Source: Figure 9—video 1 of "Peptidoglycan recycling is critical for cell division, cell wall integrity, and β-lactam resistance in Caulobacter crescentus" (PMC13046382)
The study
The authors examine how the bacterium Caulobacter crescentus takes up and reuses fragments of its own cell wall (peptidoglycan), delete genes of this recycling pathway, and test growth, cell shape and the response to β-lactam antibiotics such as ampicillin.

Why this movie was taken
It follows wild-type cells through a switch to a low dose of ampicillin; a companion movie shows a mutant lacking the recycling amidase AmiR under the same treatment. Cells sit in a CellASIC ONIX microfluidic flow cell at 28 °C, with a constant flow of rich medium (PYE) for 3 h, then PYE with 20 µg/mL ampicillin for 5 h. Single panel, no fluorescent marker; the caption says phase contrast, the methods say DIC, and the frames have a DIC-like shaded-relief look. One image every 5 min; the printed clock runs from 0 to 480 min, and a label marks the drug. Scale bar 5 µm.

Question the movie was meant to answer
How do wild-type cells grow, divide and look before and after ampicillin is added?

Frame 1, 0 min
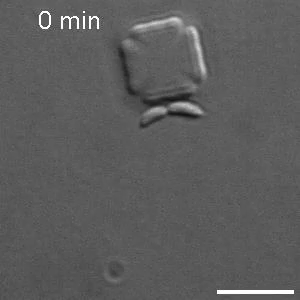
A single wild-type *Caulobacter* cell is at the end of its division cycle, or has just completed it: two curved halves, together about 4 µm long, meet at a pinch so deep that this image cannot show whether the cytoplasm is still continuous. One half is slightly longer, as expected from this bacterium's asymmetric division into a larger stalked and a smaller swarmer daughter. The longer half is probably the stalked one, though no stalk or flagellum can be resolved. The square beside the cell is most likely a fixed feature of the flow chamber.

From other work, the crescent shape depends on crescentin, while the peptidoglycan wall holds it against turgor. Penicillin-binding proteins cross-link new wall material, at midcell under the direction of FtsZ, while lytic enzymes cut old strands to allow expansion and separation. The released fragments can be imported, trimmed by enzymes such as AmiR and reused as precursors. Ampicillin blocks the cross-linking enzymes, although *Caulobacter* has a β-lactamase that can destroy the drug, so wild-type cells may tolerate a low dose.

For now the cell is in drug-free rich medium, with smooth outlines and no bulging or lysis. Its growth and division over the next 3 h provide the baseline.

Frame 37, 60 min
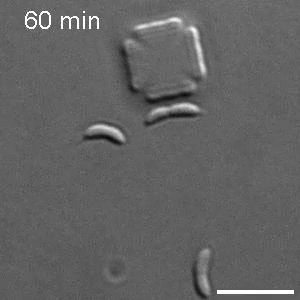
The wild-type cells are growing normally in drug-free medium, and the retained daughter is already constricting for its next division. The pair had parted by 5 min: the longer half stayed beside the chamber feature, while its shorter sister was caught drifting away and settled nearby by 10 min, about 2 µm long. A third cell arrived from the lower edge of the field at the same time, probably carried in by the flow.

The retained cell lengthens from about 2.4 to 3.7 µm, with a shallow waist near 50 min that is clear by 60. FtsZ-directed wall synthesis is probably now pinching midcell. The sister reaches only about 2.8 µm without a waist. That fits the known asymmetry: stalked daughters usually start replication at once, whereas swarmers first differentiate. A faint tip at the retained cell's outer pole may be a stalk, supporting the earlier stalked assignment, and a fainter thread at the sister's outer pole by 60 min may be its first stalk. All three cells keep smooth, curved outlines, so wall insertion and cutting appear balanced.

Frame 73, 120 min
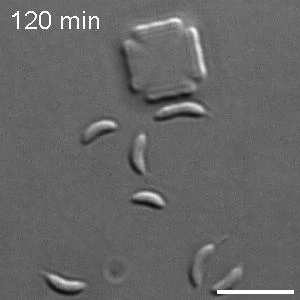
The wild-type cells are completing their drug-free cycles: all three divide, and with one newcomer in place by 90 min the field now holds seven. The retained cell's waist deepens through 80 min, when it spans about 4.5 µm, and its daughter is free by 85, about 80 min after the previous division. The third cell separates by 100. The sister released at the start divides at about 105, some 20 min after the retained cell, which supports its being the swarmer.

The retained cell regrows from about 2.7 to 3.4 µm by 120 min. Its pole tip persists, and the third cell now shows a thin stalk at the pole opposite its division site, so the stalked assignment is firmer. The retained cell's new daughter, probably a swarmer, drifts across and comes to rest beside its elder sister by 95 min and lengthens; a faint polar thread at 120 may be a new stalk.

Every septum closes cleanly, without chaining or bulging, so septal synthesis and wall cutting are probably well coordinated.

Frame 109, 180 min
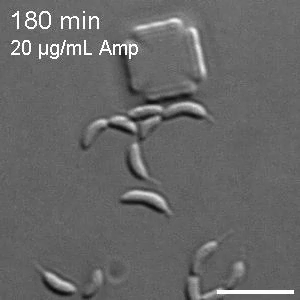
The wild-type cells complete another round of drug-free division, so they enter ampicillin as a healthy, unsynchronised population. The retained cell is deeply pinched by 150 min, when it spans about 4.5 µm, and apparently separate by 155–160, about 70–75 min after its last division. The stalked cells near the lower edge also divide by about 180, while the leftmost cell is constricted but may still be joined to its daughter.

The middle cell's faint polar thread is now a clear stalk, supporting the earlier reading. It divides by 160 at the end opposite the stalk, only about 75 min after birth and no later than its stalked sister, so the swarmer delay is not obvious in every lineage here. The small cell below it lengthens from about 2.2 to over 3 µm and grows a stalk without dividing, which does fit a swarmer daughter that differentiates before replicating.

Most new daughters remain wedged together. One looks angular, but already did at 160 min, so tilt or crowding is likelier than wall damage. The ampicillin label has only just appeared; blocked cross-linking would need further growth to show.

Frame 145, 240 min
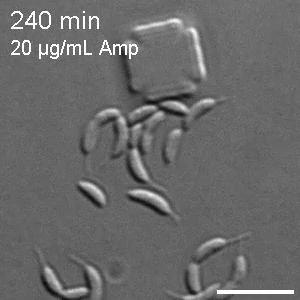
The wild-type cells keep growing and dividing through their first hour in ampicillin, so enough cross-linking activity remains for both elongation and septation. The retained cell by the chamber feature releases a daughter between about 210 and 230 min, roughly an hour after its last division, close to its drug-free pace. The lower stalked cell, which had not divided by 180 min, pinches at 200–210 and separates by 220, as expected of a former swarmer that differentiated first. Other cells constrict or divide too, including the middle cell.

The angular daughter lengthens into an ordinary curved cell with a waist, which supports tilt or crowding over wall damage. A neighbour at the lower left now carries a clear stalk, so polar growth also continues.

No cell bulges, filaments or lyses. Because flow renews the drug, periplasmic β-lactamase probably protects each cell by hydrolysing ampicillin near its targets. One hour is only about one cycle, so slower wall damage remains possible.

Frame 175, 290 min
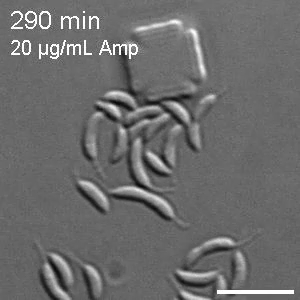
The wild-type cells still elongate and divide almost two hours into ampicillin, so they can both insert wall and finish septa. In the left cluster, a pinched cell resolves into two by about 265–270 min. Pairs in both lower groups also part by about 255–265 min, and their freed daughters swing alongside neighbours, so the septal wall has been cut through.

The small cell at the lower left of the main cluster lengthens from about 2.2 to 2.7 µm and gains a faint polar thread. It is probably a swarmer daughter building a stalk. The middle cell's stalk also lengthens, so polar growth persists.

One possible early effect is in the lower stalked cell, which reaches about 4.5 µm some 70 min after dividing, without a deep waist. Partial inhibition of the septal cross-linking enzyme could delay its constriction, but one long cell may be ordinary variation. No cell bulges or lyses, consistent with β-lactamase protection.

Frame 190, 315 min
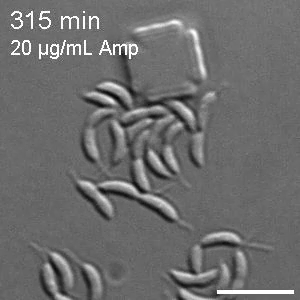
The wild-type cells keep completing septa more than two hours into ampicillin. The long lower stalked cell settles the earlier doubt about its constriction: a shallow waist at 300 min becomes a deep pinch by 310–315, so its septal machinery works. It is now about 5.4 µm long, some 95 min after its last division, so division may be slightly delayed relative to elongation, though one cell cannot show a drug effect. The retained cell is a useful contrast: swung out to the right of the chamber feature, it parts from its daughter by 295–300, about 75 min after its last division and close to its drug-free pace.

The leftmost and middle cells also resolve into two by about 305–315 min, and another near the middle cell appears to do so. In the lower right group, the stalked cell parts from its daughter, which swings away at the new pole, so the wall there has been cut. The probable swarmer daughter lengthens from about 2.7 to 3.2 µm, shows a clearer stalk and begins constricting, supporting the earlier reading.

Some daughters look paler, probably because they tilt out of focus, since their outlines stay intact. No cell bulges or lyses, consistent with β-lactamase protection.

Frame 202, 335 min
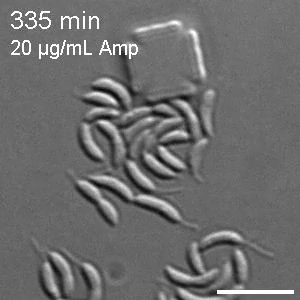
The wild-type cells finish another set of septa about two and a half hours into ampicillin, so septal synthesis and the cutting that releases daughters both still work. The long lower stalked cell, deeply pinched at 315 min, bends sharply at its division site by 335 and its daughter shifts to a new angle. They have therefore probably separated, some 110–115 min after the last division: slower than most earlier cycles, but not blocked.

The probable swarmer daughter beside it lengthens from about 3.2 to 3.8 µm and deepens its waist, so its first constriction is advancing. Beneath the chamber feature, another cell's constriction deepens until two halves are distinct. Newly divided pairs in the cluster swing apart at their new poles.

One pale daughter regains normal contrast as it swings, while the right-hand stalked cell fades as it turns, which supports tilt over wall damage. No cell bulges or lyses, still consistent with β-lactamase protection.

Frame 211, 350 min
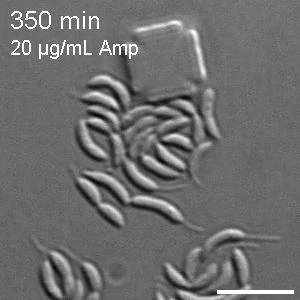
The wild-type cells complete another burst of divisions by 170 min in ampicillin, so septal wall synthesis and cutting still keep pace with growth. In the left cluster, a long curved cell bends at its waist by about 345 min and is two cells by 350. Its upper daughter swings alongside a neighbour, showing that the new poles are free. In the lower right group, a V-shaped cell develops a sharp notch and probably separates, while the curved cell under the chamber feature's outer corner resolves into two halves.

The probable swarmer daughter, deeply pinched at 335 min, now has its halves angled apart, so its first division is probably complete. That is about 125–130 min after its birth, longer than the 75–115 min of the earlier swarmer daughters, so a modest slowing is possible, though one cell cannot show it.

The right-hand stalked cell, the retained cell's last daughter, has faded to a thin crescent with its stalk attached. One pole stays sharply in focus while the rest pales gradually, which favours tilt; leakage is less likely but not excluded. No other cell bulges or lyses, consistent with β-lactamase protection.

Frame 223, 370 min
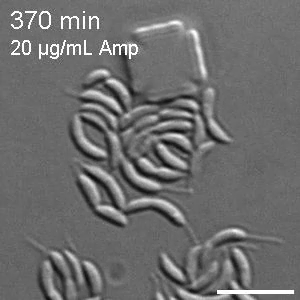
The wild-type cells go on elongating, constricting and separating more than three hours into ampicillin, so wall insertion and septal cutting still work together. At the top of the left cluster, a long arched cell becomes two short daughters by 370 min, the upper one shifting to a new angle. Low in the main cluster, another cell goes from a nearly smooth outline to a deep, bent waist between about 355 and 370 min, though separation is not yet clear.

The probable swarmer's lower daughter swings further at its new pole, strengthening the earlier reading that its first division is complete. The pair under the chamber feature's corner also angles apart, while the retained cell beside it lengthens and kinks but keeps a continuous body. The stalked cell below the cluster, born of the long cell's division, reaches roughly 4 µm without a deep waist, ordinary growth some 40 min into its cycle.

The faded right-hand cell keeps a sharply focused upper end and a continuous pale body, with no burst, so tilt is likelier than lysis. The other cells show no bulging, consistent with β-lactamase protection.

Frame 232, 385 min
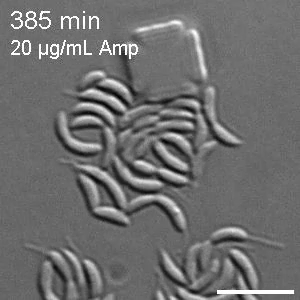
The wild-type cells still complete septa about 205 min into ampicillin, so septal wall synthesis and cutting continue through several rounds of growth. Low in the main cluster, the cell with the deep, bent waist keeps its halves joined through 380 min. By 385 they are two cells, lying at new angles with a clear gap at the new poles. That resolves the earlier uncertainty, and the waist took roughly 30 min from first forming to release.

Other cells elongate. The leftmost curved cell grows from about 3.6 to 4.1 µm and swings outward, probably pushed by growing neighbours. The stalked cell below the cluster reaches about 4.7 µm and bends more sharply, still without a deep waist; it is only about 55 min past its last division, so this is not yet a late septum. A stalk on the lower-left cell becomes clear, through lengthening or better focus.

The faded right-hand cell stays pale, but its sharply focused upper end lengthens, which points to a tilted, growing cell rather than a lysed one. No clearly imaged cell bulges or bursts, consistent with β-lactamase protection.

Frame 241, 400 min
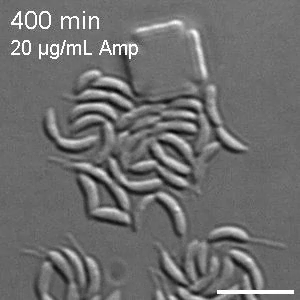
The wild-type cells still finish septa about 220 min into ampicillin, so both cross-linking and daughter release keep working. The stalked cell below the main cluster, about 4.7 µm long without a deep waist at 385 min, kinks sharply by 395. By 400 it is apparently two cells meeting at an angle, about 70 min after its last division. That is back to the drug-free pace, although its previous cycle took 110 min or so, so the earlier slowness was not a lasting block.

The retained cell, at the right of the chamber feature, pinches deeply at about 4.9 µm, though separation is not certain; some 100 min have passed since its last division, its slowest cycle so far. The leftmost curved cell lengthens from about 4.1 to 4.6 µm and may be narrowing at its bend. At the top of the left cluster, a stalked cell gains a shallow waist. The short daughter freed at 385 min pivots at its new pole and lengthens slightly.

The faded right-hand cell's upper part gains length and a shadowed edge, which favours tilt over lysis. The newly angled daughter pales similarly but keeps an outline. No bulging or bursting is visible, consistent with β-lactamase protection.

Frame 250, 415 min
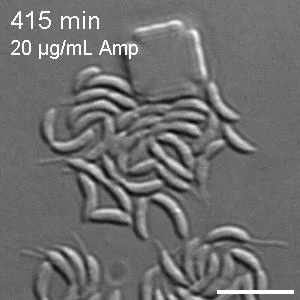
The wild-type cells still divide almost four hours into ampicillin, and several events resolve cleanly, so septal cross-linking and the wall cutting that frees daughters remain coupled. The retained cell, deeply pinched at 400 min, is two cells by about 405–410. By 415 their new poles have slipped past each other, which shows the envelope between them has been cut. This cycle took about 110 min, against 65–80 min for its earlier ones.

The stalked cell below the main cluster has also completed its division: its pale daughter straightens, regains contrast and stands apart, supporting tilt over lysis. The leftmost curved cell bends more sharply where it seemed to narrow and may be close to separating. In the cluster's interior, an oblique cell lengthens from roughly 3.2 to 3.7 µm with a shallow waist, so elongation continues into constriction.

The long-faded right-hand cell now appears as two: its upper half is a separate, well-focused daughter, and the stalked half below remains pale but outlined. A cell that grows and divides has not lysed, so tilt explains the fading. No clearly imaged cell bulges, bursts or filaments, consistent with continued β-lactamase protection, though this movie cannot test it.

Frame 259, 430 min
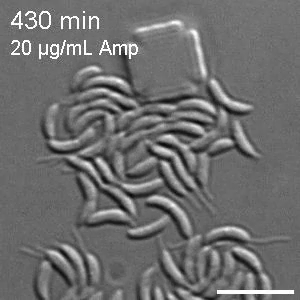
The wild-type cells still finish septa 250 min into ampicillin, so septal synthesis and daughter release remain coupled. The interior oblique cell, only shallowly waisted at 415 min, kinks at its waist by 425 and is probably two cells by 430, its halves angled and offset at the new poles. The leftmost curved cell now shows a sharp break at its bend, so its division is probably complete too. At the lower left, two long neighbours deepen their waists.

Below the main cluster, a short daughter swings roughly a quarter turn by 420 min and then stays beside its sister, probably shifted by neighbour pressure or flow.

Two stalks extend clearly from the interior group by 425. They were already faintly present, so reorientation or focus is likelier than such rapid stalk growth. The faded right-hand cells recover contrast and intact outlines, further favouring tilt over lysis. No clearly imaged cell bulges, bursts or filaments, consistent with β-lactamase protection.

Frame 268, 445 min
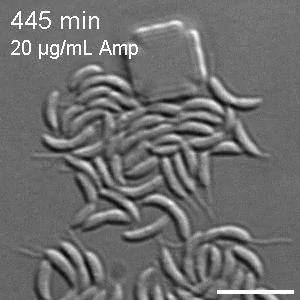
The wild-type cells release another set of daughters by 265 min in ampicillin, so septal synthesis and the wall cutting that frees new poles still work together. In the interior group, the kinked halves seen at 430 min swing apart by 435: two short daughters now lie crosswise above the stalked cells, at the ends opposite their stalks. This confirms the division suspected earlier and fits *Caulobacter*'s fixed polarity.

The two long neighbours at the lower left, which had deepening waists, also resolve. By 445 min each is apparently two cells, with halves offset or angled at the new poles. The leftmost cell's halves move apart by 440, confirming that division too.

The curved cell to the right of the chamber feature lengthens slightly and swings outward, while the packed rows beneath the feature shift the same way, probably pushed by neighbours' growth. No clearly imaged cell bulges, bursts or filaments, still consistent with β-lactamase protection.

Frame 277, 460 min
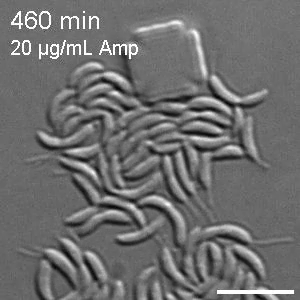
The wild-type cells still constrict and separate 280 min into ampicillin, so septal cross-linking and wall cutting remain active. The curved cell to the right of the chamber feature, the stalked half of the retained cell's last division, lengthens from about 3.8 to 4.2 µm. It bends at a narrowing by 455 min and is sharply notched by 460, its outer half swinging upward; separation is likely but not certain. This comes only about 55 min after its last division, so its slow previous cycle was not followed by another. At the top of the left cluster, a long arched cell also resolves into two short daughters, with a clear break between them by 460.

The newly separated leftmost daughter pivots inward by 450 and comes to lie against its neighbours, as expected once its new pole is free. A pale cell at the lower left regains contrast, again favouring tilt over leakage. The rows beneath the feature shift outward, probably pushed by growth, while the two stalked interior cells barely change and keep their stalks.

No clearly imaged cell bulges, bursts or filaments, consistent with β-lactamase protection.

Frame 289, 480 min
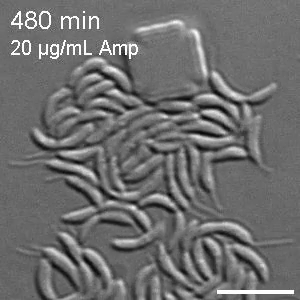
The wild-type cells reach the end of five hours in ampicillin still elongating and dividing, so neither wall insertion nor septation has failed at this dose. The long arched cell below the main cluster, nearly 5 µm long and smooth at 460 min, kinks at a narrowing by 470. By 480 it is apparently two cells with a sharp break between them. Its wavy neighbour also kinks by 470, and its outer half angles away, so it has probably divided too. Both freed halves pale, most likely through tilt, as in earlier daughters that recovered.

The notched pair beside the chamber feature shows a clearer break but stays end to end. The left-edge cells shift outward, probably pushed by growth, and their stalks remain clear.

Over the movie, these cells keep their curved shape and make stalks without bulging, lasting filamentation or confirmed lysis. That fits β-lactamase protection, with peptidoglycan recycling perhaps supporting it, but only the AmiR-mutant comparison can test that role.

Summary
*Caulobacter* must cut old peptidoglycan and cross-link new strands to elongate, constrict and release unequal daughters. From other work, ampicillin blocks the cross-linking enzymes, while a chromosomal β-lactamase can destroy such drugs (PMC10754441).

The nearly divided pair at 0 min parted within 5 min and founded the main group; other cells arrived at the lower edge. In drug-free medium the retained stalked cell divided at about 70–80 min intervals. Probable swarmer daughters grew stalks and took about 75–115 min to their first division, one cycle running 40 min into the drug.

After ampicillin was added at 180 min, cells kept elongating, constricting and separating. The main group's projected area doubled about every 100 min before the drug and about every 105 min in its first two hours. Two stalked cells had one slow cycle of about 110 min, reaching about 4.9 and 5.4 µm, but completed their septa and next divided after about 55 and 70 min. Pale cells regained contrast, and the longest-faded one itself divided, so tilt explains it. No confirmed bulging, lasting filamentation or lysis appeared. β-lactamase protection is the likely explanation; recycling may support it, but this movie alone tests neither.

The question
The movie answers the question clearly for gross growth and shape, but only partly for rates. Before ampicillin, wild-type cells divided into smooth, curved daughters (0–180 min). During treatment, they continued dividing and making or keeping stalks, without confirmed bulging or lysis. The frames at 240 and 350 min show intact early and mid-treatment cells; 415 and 480 min show expanded groups of curved and stalked cells.

A modest effect cannot be excluded: some cells became longer before dividing, two stalked cycles were slow and one swarmer needed about 125–130 min. Few lineages were followed before treatment, and later crowding, tilt and cells crossing the field edge hamper counting. In the companion movie, cells lacking AmiR under the same schedule mostly lengthen, some beyond 6 µm, and appear broader, with few separations. The dose is therefore not harmless without AmiR, though one field per strain does not show how recycling protects.

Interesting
1. Some treated cells reached 4.7–5.4 µm before separating, compared with about 3.6–4.5 µm for cells about to divide before the drug. Mild inhibition could delay septation more than elongation, but crowding or normal variation could do the same, and the slow cycles were not repeated. Confidence is low. Track many lineages with and without drug, alongside an FtsZ reporter and septal wall label.

2. The right-hand lower stalk appears longer at 350–480 min than at 240 min. Stalk growth may be relatively drug-tolerant, or stalks may simply lengthen with age. I am fairly sure of the lengthening, but not of any drug link. Pulse-label new wall at stalk bases and compare age-matched cells across doses.

3. Daughters often angle sharply apart at the division site, then pivot or slide. A last wall connection might act as a hinge, or neighbour pressure might drive the movement. The pattern is clear, its cause uncertain. Image isolated cells every second with cytoplasmic and outer-membrane markers, comparing septal amidase mutants.

